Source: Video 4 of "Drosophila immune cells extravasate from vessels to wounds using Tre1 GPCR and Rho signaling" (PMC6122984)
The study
The authors film hemocytes (fly innate immune cells) in the wings of living Drosophila pupae, to find out whether this tissue can be used to study how immune cells relate to vessel-like wing veins and to tissue damage.

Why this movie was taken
It belongs to the basic description of the wing at about 75 h after puparium formation, when the wing is highly folded. The text discusses it before any wounding experiments, so the wing is taken to be unwounded; the caption gives only the video number. The printed label reads ubi-GMA; srp>mch-moe. Green is GFP-tagged Moesin expressed ubiquitously, labelled "epithelium"; red is mCherry-Moesin driven in hemocytes by serpent-Gal4, labelled "hemocytes". No dye marks the veins in the frames. Single panel, 50 frames; the printed clock runs from 0 to 49 min, so about 1 min per frame. A scale bar is drawn but its length is not given.

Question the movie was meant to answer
Where are the hemocytes in the wing at this stage, and how, if at all, do they move and change shape over time?

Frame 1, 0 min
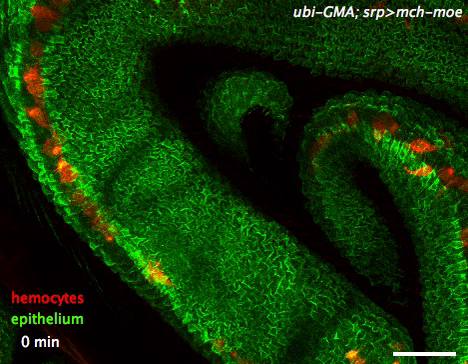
The pupal wing is two epithelial sheets lying back to back, held close together across the intervein regions and separated along the veins, which form hemolymph-filled channels. By about 75 h the wing is packed into folds inside the pupal case, and here the tissue accordingly doubles back on itself around dark gaps. GFP-Moesin binds F-actin, so the short bright strokes across the epithelium mark actin-rich structures, probably wing hairs or crumpled apical cell edges.

Hemocytes, marked by mCherry-Moesin, are macrophage-like cells that engulf debris and respond to damage. They lie mainly in narrow tracks: most sit almost in single file just inside the tissue's outer edge, taken here as the wing margin, a second group follows an inner fold, and a few sit in another small fold. The broad epithelial expanse between is nearly empty. This fits cells held within veins, although no dye confirms a lumen.

Their shapes differ: some are rounded, while others are elongated or carry short spiky protrusions, suggesting active cortical actin and perhaps adhesion to the channel wall. The uneven brightness may partly reflect depth. One frame cannot show movement. Other work at this stage describes wing hearts pulsing hemolymph, and hemocytes with it, through the veins (PMC13694715), so both crawling and carriage by fluid are live possibilities here.

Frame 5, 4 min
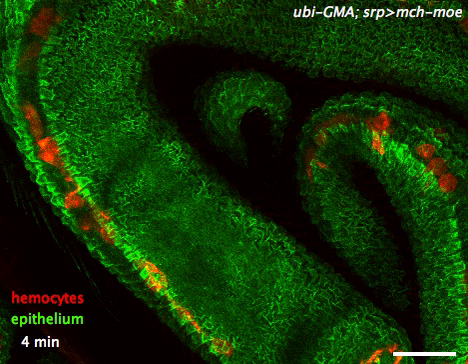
Hemocytes are travelling along the marginal channel while the epithelium around them stays put. A bright group in the upper margin shifts past fixed margin cells by roughly three cell lengths in four minutes, all in one direction. It leaves behind a dark, open stretch between two epithelial walls, which strengthens the case for a vein lumen. Crowding makes individual identities uncertain from minute to minute.

The cells remodel as they go. Some draw out into thin strands pressed against the inner wall, then compact bodies reappear, consistent with repeated actin-driven extension, adhesion and retraction. In the inner fold, stretched, spiky cells give way to three rounded ones, perhaps because they loosened their grip on the wall. From 2 min a neighbour does the opposite and wedges a tapered process in among, or over, the epithelial cells of the inner wall.

The movement is uneven: a dim cell at the top of the margin track keeps nearly the same position, or is replaced there. That alone does not separate crawling from carriage. In other work wing hearts pulse hemolymph through these veins (PMC13694715), and pulses acting on partly adherent cells would also give uneven movement and stretching.

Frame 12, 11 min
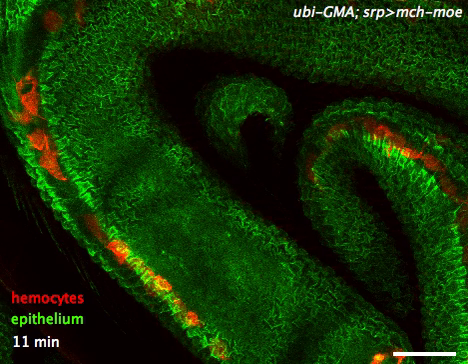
The hemocytes keep advancing along the marginal channel until about 8 min, then what had become a connected chain breaks in two. At 8 min the cells are linked by thin, actin-rich strands. By 9 min a gap opens: the leading cells continue along the margin by about a body length, while those behind nearly stall, joined by newcomers from the upper channel. Neighbours in one lumen behaving so differently suggests that cells hold the wall to different degrees. It does not show whether the cells that move on crawl or are pushed by hemolymph after letting go, and a temporary jam could contribute.

The stalled cells are still active. One holds a tapered process pointing along the channel, perhaps a leading protrusion or a trailing attachment. Another encloses a round dark space at 11 min, possibly a phagosome or vacuole, or just a gap between protrusions.

In the inner fold, the three rounded cells are replaced by elongated ones strung along the wall, so rounding looks transient. Hemocytes remain in the tracks, and the epithelium barely changes.

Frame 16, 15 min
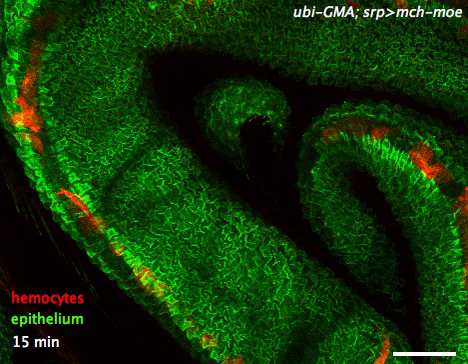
The stalled marginal hemocytes probe along the vein toward the leading group, but the chain as a whole makes no net advance. The tapered process seen at 11 min lengthens and splays into a small, actin-rich fan at the inner wall by 12 min. At 13 min it is a thin neck ending in a bulb, and at 14 min a bare spike drawn back by about half a body length. Extension and withdrawal over one stretch of wall favours an exploratory protrusion over a passive trailing tether.

At 15 min the broad body behind it is gone, and a long, narrow cell lies from the former tip position to the leading group. The body may have swept forward in under a minute, a leading cell may have reached back, or the body may have drawn back into the enlarged cluster behind. A slight focus shift at 15 min adds doubt, so this step cannot be assigned. The cells ahead of the gap hold their place.

In the inner fold, strung-out cells round up again. One stays put, and a neighbour sends out a process and shifts slightly that way. The enclosed dark space vanished within a minute, making a gap between protrusions likelier than a phagosome.

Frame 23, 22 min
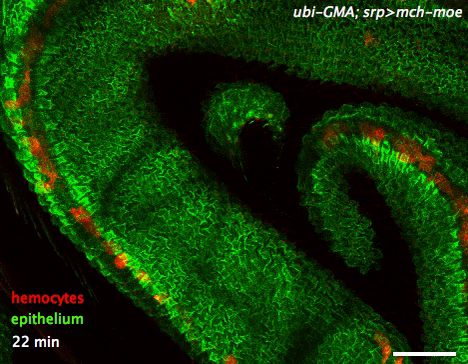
The hemocytes shuffle along the marginal vein, mixing short retreats, slow creeping and a sudden step. By 16 min compact cells fill most of the gap in the chain, brought there either by a surge from the rear cluster or by contraction of the long cell of 15 min. By 17 min the front of this group has drawn back about a body length.

From 17 to 21 min one bright cell can probably be followed. It becomes a spindle, extends a thin process ahead, and gains less than a body length while a fine strand behind ties it to the wall or its neighbour. By 22 min the strand is gone, and a cell, probably this one, sits about a body length farther on. Release of rear adhesion would explain the step, whether the cell then pulls itself forward or is pushed by hemolymph.

The rear cluster thins into single file as more cells enter from the upper channel. In the inner fold, a dim cell stays put while others spread into a chain. In the upper epithelial expanse a faint hemocyte appears at 18-19 min, branched and nearly stationary to 22 min, when a second, fainter one shows nearby. They may have crawled in or come into focus.

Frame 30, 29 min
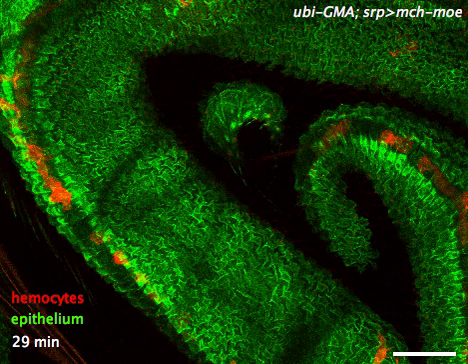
The marginal chain breaks and re-forms, and this time a hemocyte appears to move backward along the vein. At 23 min the rear group grips the wall with a forked front, and a rounded cell lies across a gap from it. By 24 min the forked front is gone, leaving a compact body farther back, while the rounded cell puts out a thin process toward the rear. At 25 min a bright cell, probably the same one, sits alone in mid-channel about a body length nearer the rear group, tapering toward it. By 26 min it is probably the front of a long, actin-rich column of several overlapping cells, which then holds almost still to 29 min while its front bunches up. The rear cells must also have stretched forward to close up. The empty channel ahead argues against a simple jam.

New arrivals behind spread onto the outer wall, and by 28-29 min thin strands reach between margin epithelial cells, probably exploratory or anchoring processes.

In the inner fold, cells round up and then appear stretched by 29 min, though a slight focus change may contribute.

In the epithelial expanse there are two faint hemocytes. The first shifts toward the second from 23 to 25 min until they touch, and the pair then reshapes in place. At least one is therefore probably motile, and hemocytes are not strictly limited to the main tracks.

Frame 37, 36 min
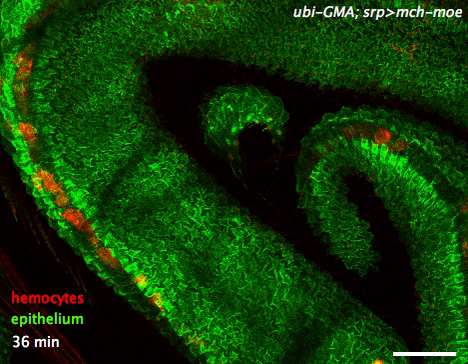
The rear marginal hemocytes slowly rejoin the leading group, closing the gap in the chain. The bright front cell rounds up by 30 min, then becomes a teardrop with a long tail by 32 min, suggesting that its front advances while its rear is still held. It gains only about a body length over the whole interval. At 34 min a dim process appears ahead of it, and by 35 min a thin strand spans the gap. By 36 min compact bodies lie there instead. The front cell may have reached forward, a dim cell may have squeezed past, or a leading cell may have stretched back.

Behind it, the column separates into distinct bodies, supporting several overlapping cells. The strands between margin epithelial cells are gone by 36 min after lasting several minutes, so they were probably transient probes, though a slight focus change may contribute.

In the inner fold, one rounded cell stays put while the chain beside it largely clears by 33 min. The wall there stays sharp, so the cells more likely left than slipped out of focus. The hemocytes in the epithelial expanse send out fine branches in turn, one about a body length long, and draw them in without travelling far.

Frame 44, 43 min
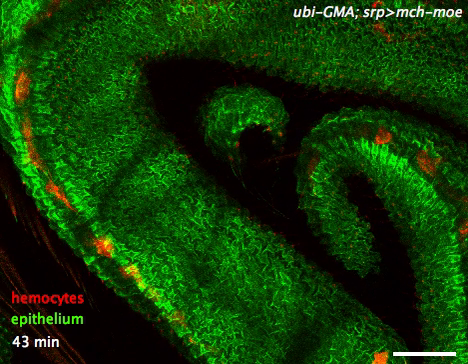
The marginal hemocytes pile up and then separate, and the leading bodies probably swing back and forth rather than only stepping ahead. By 37 min the cell behind the cluster has probably closed up to it. At 39 min a body lies just ahead of the cluster. By 40 min that place is empty except for a small, dim cell farther on, and the cluster ends in a brighter front body, as if the cell ahead had drawn back. That front body elongates across the gap by 41 min, and at 42 min a compact cell sits near the leading group. The stretch and contraction are clear, but which cell made them is not. Those behind stay put, which suggests uneven hold on the wall and is compatible with either crawling or pulses of hemolymph. By 43 min the next cell is a thin spindle with tapered ends, likely still tethered at the rear, and newcomers string out behind.

In the inner fold, the rounded cell holds its place while a neighbouring chain gives way to a separate, spread cell farther along.

In the epithelial expanse, a hemocyte compacts and shifts about a body length by 38 min, away from where the pair had met, which supports crawling. By 43 min a second, thin cell lies a short way from it.

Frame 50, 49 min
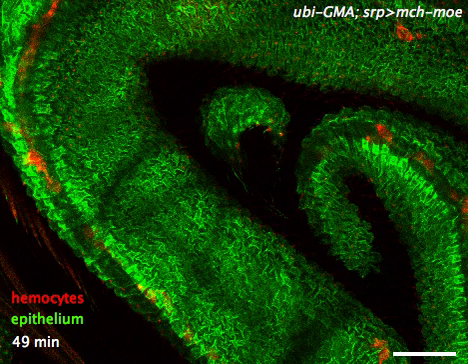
The marginal hemocytes finish by moving back along the vein. At 44 min an elongated pair lies where the compact cell and spindle of 43 min were converging. From then to 48 min the brightest body sits progressively farther back, about one body length per minute and four to five in all, as fast as the forward movement at the start of the movie. At 46 min it holds a long strand reaching toward the upper channel, the way it then goes, so the strand is probably a leading process, or an attachment that shortens, rather than a tail left by forward travel. One cell moving back is the simplest reading. Followers replacing cells that surge ahead could mimic it, since one-minute sampling does not secure identities. Reversal fits crawling cells that turn round and also to-and-fro hemolymph. By 49 min the bright body has stopped and a ribbon-like hemocyte occupies the upper channel.

In the inner fold, the rounded cell stays put but becomes irregular, while its neighbours repeatedly stretch and compact. In the epithelial expanse two branched hemocytes, separate at 44 min, draw together and touch by 48-49 min. The epithelium stays essentially still.

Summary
The pupal wing is a folded epithelial bilayer whose veins form hemolymph-filled channels. Hemocytes, macrophage-like cells marked by mCherry-Moesin, occupy a track along the margin, another in an inner fold and a small group in a further fold from 0 min onward, while the GFP-Moesin-labelled epithelium stays nearly still. In the marginal track, a bright group moves about three cell lengths forward by 4 min, exposing a lumen-like gap. The chain breaks at 9-11 min, partly closes by 16 min, breaks again around 24 min, closes by 36 min and separates once more from 41 min. Movement is not one-way: the front draws back at 17 min, a cell appears to go back at 24-25 min, and from 44 to 48 min the brightest body retreats four to five body lengths. Throughout, cells extend thin processes, stall, round up and step, and newcomers enter from the upper channel. In the inner fold, cells alternate between rounded and stretched, and from about 12 min one place is always occupied, probably by a single resident cell. From 18-19 min faint, branched hemocytes, soon at least two, reshape and meet in the open epithelium.

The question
Most hemocytes lie in narrow tracks, probably veins, along the margin and inner fold (0, 11 and 22 min), with few elsewhere. They are dynamic: marginal cells move to and fro in a stop-and-go manner while repeatedly stretching, branching and rounding, with net forward shifts at 0-8 and 29-36 min, little net shift between, and a net backward shift at 43-49 min. Inner-fold cells change shape more than they travel. The movie shows clearly where the cells are in this plane and that they move and reshape. It only partly answers how they move, because one-minute sampling and crowding blur identities. In other work at this stage, wing hearts pulse hemolymph and hemocytes through the veins (PMC13694715). Stalls, stretching and reversals fit such pulsed carriage of partly adherent cells, active crawling, or both, and without a lumen marker or flow tracer the movie cannot choose.

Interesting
1. The marginal chain repeatedly breaks, re-forms and reverses, with thin strands linking cells to each other or the wall (9, 24, 41 and 46 min). Cells may alternate between holding the wall and being moved by pulses, or may crawl and turn round. The breaks are clear, the late reversal is likely, and the cause is open. Imaging several frames per second with a hemolymph tracer, with and without beating wing hearts, and integrin knockdown in hemocytes would test this.

2. At least two hemocytes lie outside the main tracks, branching and meeting twice (23-25 and 44-49 min), with a shift of about a body length at 37-38 min. They could be squeezing between the epithelial sheets or lying in an unseen vein. I am fairly confident that they move, but not of their depth. Z-stacks with basal-membrane and lumen markers would settle this.

3. The inner-fold track empties: its hemocyte signal falls by about half over the movie, against about a quarter in the marginal track, while one rounded cell stays. Bleaching alone should not differ so much, and the wall stays sharp, so hemocytes have probably left, leaving a more adherent resident. My confidence is moderate. Photoconverting these cells and tracking them through the whole fold would check it.

